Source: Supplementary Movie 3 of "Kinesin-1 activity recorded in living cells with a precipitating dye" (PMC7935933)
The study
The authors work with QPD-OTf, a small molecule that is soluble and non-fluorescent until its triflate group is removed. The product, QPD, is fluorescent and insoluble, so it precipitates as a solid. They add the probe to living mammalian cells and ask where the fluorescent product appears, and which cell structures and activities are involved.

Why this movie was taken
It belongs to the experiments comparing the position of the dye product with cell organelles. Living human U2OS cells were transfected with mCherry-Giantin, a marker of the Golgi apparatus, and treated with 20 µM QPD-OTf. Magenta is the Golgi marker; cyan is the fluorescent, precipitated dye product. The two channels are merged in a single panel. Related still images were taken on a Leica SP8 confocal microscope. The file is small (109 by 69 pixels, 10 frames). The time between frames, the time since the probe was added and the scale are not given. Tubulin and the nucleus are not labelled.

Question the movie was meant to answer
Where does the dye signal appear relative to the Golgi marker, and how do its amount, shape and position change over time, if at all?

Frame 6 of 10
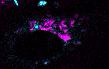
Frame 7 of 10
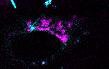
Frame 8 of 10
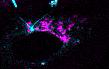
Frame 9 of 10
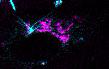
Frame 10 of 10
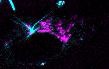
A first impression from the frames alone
Solid QPD grows outward from one juxtanuclear focus as an aster of thin, partly curved fibres, suggesting microtubule tracks and perhaps an outward motor. Frames: the spiky spot of frame 7 has two long fibres in frame 8 and several arms in frames 9-10. All meet at one bright centre, and they extend well beyond Giantin-rich membrane. Knowledge: microtubules in many interphase cells radiate from a juxtanuclear centrosome close to the Golgi, with plus ends outward. A plus-end-directed kinesin moves cargo outward along them. Inference: the probe or its product may be deposited along microtubules, possibly by a kinesin converting, concentrating or carrying it, so the fibres could record motor activity on a subset of tracks. Neither tubulin nor motor is shown, and asters can also form by crystal branching without cells.

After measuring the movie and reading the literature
Dye crystals sprout outward from the Golgi
In one living human cell, a solid fluorescent dye starts as a dot at one end of the Golgi and then sends out thin arms; the source paper already reports this and ties it to kinesin-1 on microtubules, but whether each arm follows a motor's path is not shown by the movie.

What the movie cannot test comes first: neither tubulin nor kinesin is labelled and nothing is perturbed, so the tracks and the motor are outside its reach. It shows one labelled cell.

In that cell (1 of 1) the star of fibres is real. A dot stands out at the left end of the Golgi by frame 3, before the frames given, and the peak climbs from 40 in frame 1 to 231 in frame 10 against a background SD of 1-2. Connected area grows from 33 to 153 pixels and reach from 6 to 18 between frames 5 and 10, with a pause at frames 8-9. The dimmer outer arms leave the Golgi: overlap falls from 0.97 to 0.69 at the lower threshold, though not steadily at the higher one. Two upper arms return at similar angles in frames 8-10. Curvature is not resolved. Against a simple Golgi rule, two of three lasting dye deposits in the field are 13 pixels or more from the labelled Golgi, one of them a growing rod; they may belong to untransfected neighbours.

Fibrous crystals appear in both other movies, growing in one and dissolving after wash-out in the other. Neither labels the Golgi.

The paper supplies the mechanism. Cold abolishes crystals and Taxol cuts them by 75%; brefeldin A multiplies foci; Kin330 and Kif5B knockdown reduce them; microtubules alone yield none, kinesin with tubulin does. The centre is not the centrosome in three of three examples. I put kinesin-1-dependent production and seeding near the Golgi at about 80%; Kin560 gave no significant gain, kinesore removed crystals, and Supplementary Fig. 11 shows an aster beside the compact Golgi.

Whether arms record motor paths is much less sure. Early fibres overlap microtubules, and the authors argue that the same dye from five other precursors never formed fibres. Yet AMP-PNP, which reduces motility, still left over half the strongest signal, regular asters sit in two of two mitotic cells without a matching tubulin star, and crystals cross nuclei, which the authors call an artefact. I split this as mixed 35%, tracks 30%, crystal growth 30%.

None of it is new. The abstract, Introduction, Fig. 4 and this movie's caption state Golgi-centred outward growth, and the published review contains the crystal-growth alternative. The nearest other paper opened shows Taxol crystals mimicking microtubule asters. The first reader re-derived the headline result; interest as a discovery is low.

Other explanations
1. Free crystal growth from a Golgi-located seed, kinesin-1 only supplying dye (about 30% alone). For: straight rigid arms, hexagonal cross-section, nucleus crossing, mitotic asters (they might have formed before mitosis), Reviewer 2. Against: early tubulin overlap; other QPD precursors give no fibres and fibres look helical, which the authors say an achiral molecule would not do (authors' arguments, not independently checked; a different rate of release could also explain it). Needed test: seed QPD crystals without microtubules; not found in the paper.
2. Mainly motor tracks (about 30%). Needed test: live tubulin plus dye at high time resolution, with dynein inhibition and motor-dead rescue. Not in the movie; not found in the paper.
3. Centrosome as the focus: against, centrosome and crystal centres are separate in 3 of 3 examples in Supplementary Fig. 10. Below 5%; unlabelled here.
4. Compression, drift or focus artefact: against, rise over ten frames and arms in repeated positions. Below 2% for the aster, but fluctuations such as the frame 9 pause could be focus.
5. Dye carried in Golgi vesicles along fibres: Supplementary Fig. 11 marks vesicles on crystals; compatible, not separable here.

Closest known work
PMC7935933 (source, opened): same movie, same observation, same kinesin-1/microtubule explanation, with perturbations; nothing is left as new beyond the pixel measurements. PMC2194920 (opened, passages only): Taxol crystals form asters and bundles even without tubulin; same caution about aster-shaped crystals, different compound, in vitro, no Golgi. PMC7710357 (abstract opening only, not opened): KIF5B moves Rab6 vesicles outward from the Golgi; no dye. Searches 16-18, 26 and 27 returned no independent QPD-OTf follow-up.

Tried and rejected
Automatic contiguous arm length: mostly 0 even for visible arms, so it fails its own positive control and is discarded, including its use as a null. Curvature as evidence for microtubules: not resolved. Growth direction as motor polarity: not diagnostic, any seeded crystal grows outward. 'All dye starts at the Golgi': 2 of 3 persistent deposits in the field lie 13 px or more from labelled Golgi, so narrowed to the one labelled cell. Centrosome as focus: contradicted by Supp. Fig. 10. First script crashed on a mask size and was rewritten.

